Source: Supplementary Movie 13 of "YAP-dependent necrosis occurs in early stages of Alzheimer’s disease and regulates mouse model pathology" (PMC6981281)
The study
The authors examine how and when neurons die in Alzheimer's disease, using mouse models, patient tissue and human iPSC-derived neurons. The neurons are normal or carry one or two copies of an APP mutation (KM670/671NL) introduced by genome editing into the same normal line. They also test two treatments: S1P, and a virus (AAV) expressing YAPdeltaC, a neuronal form of the protein YAP.

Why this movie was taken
It belongs to a series comparing the genotypes with and without treatment. From the order of the series, this is probably normal neurons given the empty control virus (AAV-NINS) in the YAPdeltaC experiment, but the available legend is cut off, so genotype and treatment are unsure. Single panel: red, ER-Tracker (endoplasmic reticulum); green, BTA1 (amyloid-beta inside cells); grey, apparently transmitted light. Live imaging with a ×60 setting; the methods give one image every 30 min for 48 h, but this file has 32 frames and no clock. No scale bar visible.

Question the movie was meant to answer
How do the ER and the cell bodies of these neurons behave over many hours, and is amyloid-beta label present?

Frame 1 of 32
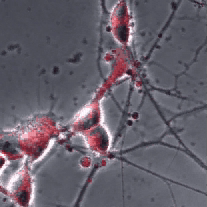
These human iPSC-derived neurons have gathered their cell bodies into a short chain and spread a branching neurite network over the dish. In each soma the ER folds membrane and secretory proteins, including APP, and stores calcium, so ER-Tracker reports where this compartment lies and whether it keeps its shape. BTA1 would report amyloid-beta produced from APP and held inside the cell. The experiment asks whether the ER and somata stay stable over many hours; in earlier work on YAP-deprived neurons, a necrotic death was preceded by ballooning of the ER. Genotype and treatment are uncertain here, although control virus on normal neurons is likely.

At the start most neurons look intact. ER-Tracker fills the cytoplasm around darker areas that are probably nuclei, and extends into the process linking the upper and middle somata. The bright phase halos fit thick, rounded cell bodies, and the long neurites are continuous. No clear, ER-free balloon stands out, and BTA1 is not evident, so any intracellular amyloid-beta is below what this display shows. The largest soma has a granular upper border, and small ER-Tracker-positive spheres lie beside several cells. They may be shed blebs or remnants of dead neurons; one frame cannot tell whether any cell is already failing.

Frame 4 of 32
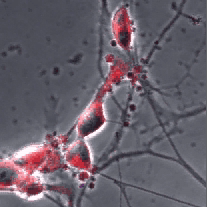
The neurons are repositioning their somata while their ER stays compact, so this looks like living cells pulling and sliding along shared processes rather than swelling. Debris stuck to the dish hardly moves, whereas the paired neurons of the chain slip apart until only a narrow contact remains, and the lower one moves toward the neighbouring cluster. Cytoskeletal traction and tension along neurites probably drive this. In each of the two, ER-Tracker still fills the cytoplasm beside a dark, probably nuclear area, with no ER-free balloon. ER-Tracker brightens by about 30% even in the uppermost neuron, which keeps its shape; dye still loading would explain this better than ER growth.

The cluster holds the main exception. What I called the largest soma now separates into a smooth, spindle-shaped neuron and a mottled, weakly ER-Tracker-positive mass at its end, with small spheres gathering above it. That mass may be a neuron breaking up, or remnants of an earlier death carried along; its start was not seen, and no ballooning preceded the change here. Below it, a very thin sheet with a faint ER patch of its own spreads into open dish, probably a second, flattened cell. BTA1 remains undetectable.

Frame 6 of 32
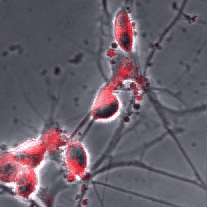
The middle neuron of the chain is migrating away from its lower partner, its soma moving toward the ER-Tracker-positive knot above while staying tethered by two thin strands. The contact with the partner narrows to a thread. A second strand, which carries faint ER-Tracker, runs instead to the bead-covered top of the mottled mass, and swings nearly parallel to the thread as the gap widens. The middle neuron is therefore anchored to both neighbours. As its soma shortens and rounds, ER-Tracker concentrates on its leading side and the dark, probably nuclear area trails. This fits cytoskeletal pulling of the cell body along its leading process, with the nucleus lagging. That dark area was present from the start and remains phase-dark, so it does not look like a new ER balloon. The lower neuron keeps its polarized ER and becomes more oval, perhaps as tension is released.

The mottled mass in the cluster now argues against my break-up reading: it stays coherent, shifts, regains ER-Tracker signal faster than the general rise in the other cells, and fine processes fan out from its edge. It is more likely a living, flattened cell with debris attached. BTA1 remains undetectable.

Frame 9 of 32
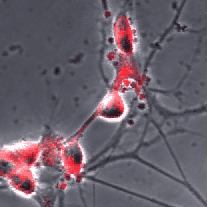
The middle neuron has slowed its migration and settles against the ER-Tracker-positive knot, still anchored behind. Its two strands, one to the lower partner and one to the mottled cell's beads, come together early and continue as one straight process carrying ER-Tracker signal. Neurite adhesion probably zips them; in cultured olfactory axons adhesion favours such zippering while tension opposes it (PMC5478281). The soma becomes teardrop-shaped, and ER now also reaches around the side of its dark, probably nuclear area, which shrinks in outline rather than ballooning. The neurites beyond shift their Y-junction while remaining continuous, so the network is still adjusting its tension.

In the cluster, the mottled cell first draws in against the spindle-shaped neuron, then, by the last frame, spreads beside the oval neuron as a thin, grainy sheet. Its ER signal weakens as it widens, although ER-Tracker still brightens slightly elsewhere. This fits the same material flattened over more area and supports a living, flattened and perhaps non-neuronal cell, though early fragmentation is not excluded. The gap below it is veiled by the second thin cell, whose faint ER patch stays separate. The oval neuron keeps its polarized ER, and BTA1 remains undetectable.

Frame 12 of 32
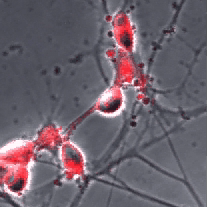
The mottled cell pulls its spread body back together, weakening the idea that its thinning was early fragmentation. It withdraws from beside the oval neuron over successive frames and ends as a compact, grainy mound covering roughly 40% less area. Its ER-Tracker signal becomes more even and brighter than in the spread state; ER packed into a thicker cell explains part of this, but the uppermost neuron brightens too. Fine processes radiate from its outer edge, probably filopodia or retraction fibres. Repeated spreading and contraction suggests working actomyosin and adhesion. The second thin cell shows the same behaviour: it suddenly gathers into a small, strongly ER-Tracker-positive body at the base of the gap, then is largely lost from view.

The oval neuron keeps ER at one pole beside a persistent ER-poor area, while ER-Tracker-positive beads at its base draw in against the soma. The middle neuron stays tethered on both sides; its neck toward the knot stretches, then shortens as the soma rounds, consistent with changing tension. The uppermost neuron still has the small ER-poor spot near its far end that was visible in earlier frames, perhaps a vacuole or a thinner region, and too small to call ballooning. No neuron visibly ruptures, and BTA1 remains undetectable.

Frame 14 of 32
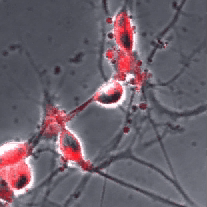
The mottled cell is crawling out of the cluster, which strengthens the view that it is alive and motile. It first sends a weakly ER-Tracker-positive, phase-dark extension into open dish while its link to the spindle-shaped neuron stretches into a narrow trailing process. Its ER signal then spreads forward into the new front and partly recovers. This order fits protrusion led by actin, with adhesion and contraction bringing the ER along behind, though the molecules are not visible here.

The oval neuron seems to respond to changing pull: it widens briefly, then lengthens into a spindle, and ER-Tracker-positive material now tapers into the base of its long neurite. The middle neuron's tether meets this neuron and the mottled cell at one junction, so tension is probably shared among all three.

The uppermost neuron's small ER-poor spot becomes less distinct rather than growing, which argues against early ballooning there. The larger ER-poor areas do not inflate, and BTA1 remains undetectable.

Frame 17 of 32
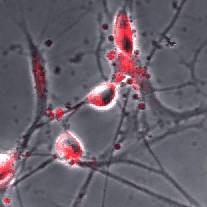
The mottled cell completes its escape from the cluster and becomes a smooth bipolar migrant. It elongates, contracts into a short body with stronger ER-Tracker signal, then stretches again between long leading and trailing processes as the signal weakens. This stretch-and-contract cycle fits adhesion at the front followed by actomyosin pulling on the body. ER-Tracker-positive beads stay at the neurite junction, so some of its earlier mottling was probably attached debris or shed material; such a smooth migrant could be a young neuron, a progenitor or glia.

The middle neuron reverses its internal polarity: its dark, probably nuclear area moves to the knot side while ER collects beside the tether, and the soma slides slightly back along it. Nuclear translocation or rolling of the soma could both explain this. The oval neuron shortens into a teardrop, with ER reaching farther around its ER-poor area, probably as pull is redistributed.

The cluster's somata move partly out of view, so their fate is uncertain. No ER balloon or BTA1 signal appears.

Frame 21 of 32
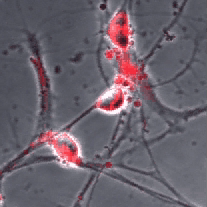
The oval neuron is rebuilding its polarity around the shared neurite junction. The junction beads and its soma come together, and then the soma stretches into a spindle while ER-Tracker signal spreads through it and along the process beyond. Tension or a strengthened adhesion could draw ER into that process. The beads stop being distinct as this band forms, so my debris reading is less secure: some may be ER-filled neurite swellings, though debris pressed against the cell is possible.

The middle neuron moves toward the knot, slips back along the tether as a stretched soma for one frame, then returns. During this its ER forms a rim on both sides of the dark area and then gathers on the knot side. This second reversal, coming with the slip, favours rolling of the soma over directed nuclear translocation, without proving it. Its two tether strands become one straight process.

The knot itself behaves like a cell: faint ER-Tracker signal reaches from it into the base of the thick, curving neurite beyond.

The migrant contracts, then stretches back toward the junction, its ER thinning, so its travel is not one-way. The uppermost neuron broadens slightly, and its small ER-poor spot is clear but not expanding. No ballooning, rupture or BTA1 signal appears.

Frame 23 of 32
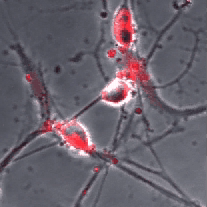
The linked somata are being drawn toward the knot, with the oval neuron moving most, chiefly in the last step. Debris stuck to the dish stays in place, so this is real cell movement. The neurite junction moves along with the oval soma, while the straight tether from the middle neuron passes against that soma's shoulder into the junction. This fits tension carried through the tether to the junction and its attached soma, although crawling or pulling through other neurites could contribute.

ER-Tracker signal in the oval neuron gathers at the pole away from the tether, while the process on the junction side loses its even band and again carries separate swellings. Its ER distribution is therefore reversible, and the band was not a lasting rebuild of polarity. Whether the swellings are neurite ER or attached debris remains open.

The migrant's ER first spreads and fades; then its body shortens toward the junction and its far process swings aside. The middle neuron's ER forms a thinner rim around its dark, probably nuclear area, without clear somatic swelling. The uppermost neuron narrows again. No rupture or BTA1 signal is visible.

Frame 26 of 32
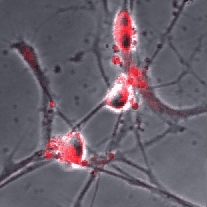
The oval neuron is spreading into the shared neurite junction. Its soma broadens over successive frames, the separate ER-Tracker-positive swellings crowd against it, and its dark, probably nuclear area narrows to a crescent on the opposite side. The phase halo breaks up on the junction side but stays strong on the far side, so local flattening, or overlap with junction material, is likely. This is also the change that most resembles ER enlargement so far; persistence or a smooth swelling would strengthen that reading.

The pull toward the knot was not lasting: the oval soma now shifts away from it, and the tether lengthens slightly while remaining straight.

The knot starts to send its ER outward: ER-Tracker signal extends well along the thick, curving neurite on the side away from the middle neuron, as expected if that neurite is the process of a living, flattened cell.

The migrant reverses, stretching away from the junction before its ER gathers in a compact body near its far end and leaves a thin, forked trailing process. An ER-Tracker-positive bead stays behind on that process, perhaps attached debris or a neurite swelling.

The uppermost neuron's ER-poor spots do not grow beyond their earlier size. No rupture or BTA1 signal is visible.

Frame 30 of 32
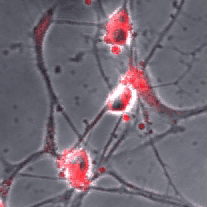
The oval neuron withdraws from the shared neurite junction, which weakens the reading that its broadening was ER enlargement. Its soma stays wide at first, then slides farther from the knot and ends as a compact oval with a phase halo on both sides. ER-Tracker concentrates at the pole away from the tether and curves around the dark, probably nuclear area. No smooth balloon forms, so spreading and overlap explain the earlier width better. The tether lengthens but holds.

The knot cell goes on filling the thick, curving neurite with ER, while its contact with the uppermost neuron thins to fine strands. It looks like one elongating cell shifting its weight away from the chain.

The migrant stretches, gathers its ER into a short body bearing fine processes, and extends a long process toward the uppermost neuron; its body then elongates again as the signal weakens. The uppermost neuron broadens on that side and draws back from the knot, perhaps under new tension, though independent spreading is possible. Its lower ER-poor area looks rounder but gains some ER-Tracker signal, which fits a nucleus in a flattening soma better than a balloon. No rupture or BTA1 signal is visible.

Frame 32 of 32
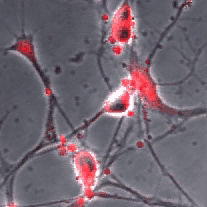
The oval neuron finishes detaching its soma from the shared neurite junction, mostly in the first step. It narrows to a pear shape, and its ER tapers into the neurite base on the opposite side. Separate ER-Tracker-positive beads stay behind at the junction, confirming that its earlier width was partly overlap. The tether from the middle neuron runs on to this junction, which is now clear of the soma.

The knot cell shifts its ER fastest here: ER-Tracker signal in the thick, curving process roughly doubles and becomes one continuous, elongated body. This is movement or packing of ER within a smooth, unruptured outline, not a balloon.

The migrant loses its visible link toward the uppermost neuron, sends out fine processes, and shortens back toward the junction as its ER concentrates, again fitting contraction after release.

The uppermost neuron narrows, and its small ER-poor spot reopens to about the size it had early in the movie. It thus comes and goes with cell shape and shows no net growth, which favours thinning or a stable vacuole over ballooning. The followed somata stay motile, with no sustained ER ballooning, rupture or detectable BTA1. That fits healthy control neurons but cannot by itself establish genotype or treatment.

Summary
Cultured neurons adjust soma position and neurite tension while the ER keeps making proteins and storing calcium. Here the ER repeatedly changed place and thickness with cell shape. At 30 min per frame the movie lasts about 15.5 h; if frames were skipped to cover 48 h, these times triple. The companion movies examined have 33 or 34 frames, so they share this uncertainty.

ER-Tracker brightened in all cells over about frames 1–12 (roughly twofold in the uppermost neuron) and then levelled off, so early brightening is probably dye loading, not ER growth.

The middle neuron left its lower partner (frames 4–9, about 1.5–4 h), stayed tethered both to it and to the bead-covered neurite junction, and later shifted its ER around the nuclear area and back (frames 9–23, 4–11 h). A mottled cell escaped the cluster (frames 12–17, 5.5–8 h), then migrated by stretching and contracting. The oval neuron broadened over the neurite junction (frame 26, 12.5 h) and withdrew (frames 30–32, 14.5–15.5 h).

Looking back, the "knot" is probably a living, flattened cell. Its ER lies toward the middle neuron at first, enters the base of the thick neurite on the opposite side by frame 23, and fills an elongated body there by frame 32. Cytoskeletal traction probably drives these movements, but was not measured.

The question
The movie answers most of it for the cells that stay in view. In the followed neurons the ER stays mobile and somata survive: the middle neuron (frames 1, 9, 17, 23, 32) and oval neuron (same frames) reshape without sustained ballooning or rupture. The oval neuron's broadening in frame 26 reversed by frame 32. The uppermost neuron's second ER-poor area, already present early, fluctuates and ends no larger than in frames 3–12. Several cluster cells leave view around frame 17, so their fate is unknown.

BTA1 is absent from every frame, which does not exclude weak amyloid-beta below display threshold. The comparison is informative. In the untreated homozygous companion, BTA1 fills the somata throughout; the soma bulges out as a smooth, ER-poor bubble by frame 17 while two of its neurites fade. The untreated normal companion has no clear BTA1 in its somata, like this movie. This movie therefore behaves like normal neurons. It cannot prove genotype, and one field cannot show whether the virus had any effect. Other work by this group links intracellular amyloid to loss of YAP, ER expansion and necrotic rupture (PMC8251586); none of the visible steps of that sequence appears here.

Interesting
First, the middle neuron's ER moves from the knot side to the tether side and back (frames 9, 17, 23), and the soma slips along the tether during the return (frame 20). This could be soma rolling or nuclear movement under changing tension. The relocation is fairly certain, its cause is not. A nuclear label with three-dimensional imaging would separate them, and laser-cutting the tether would test tension.

Second, the migrant, the knot cell and a second thin cell below the cluster (frames 3–10) reshape far more than the round neurons, and the migrant's ER signal weakens on stretching and recovers on contraction. They may be progenitors, glia or young neurons. The behaviour is clear, identity a guess. Staining afterwards for neuronal, progenitor and glial markers, with myosin inhibition, would test identity and mechanism.

Third, ER-Tracker-positive beads gather at the neurite junction and stay when the oval soma leaves (frames 17, 32). They could be neurite swellings, shed blebs or remnants of dead cells; confidence is low. A membrane label, ER-targeted fluorescent protein and photobleaching would show whether they connect to living ER.

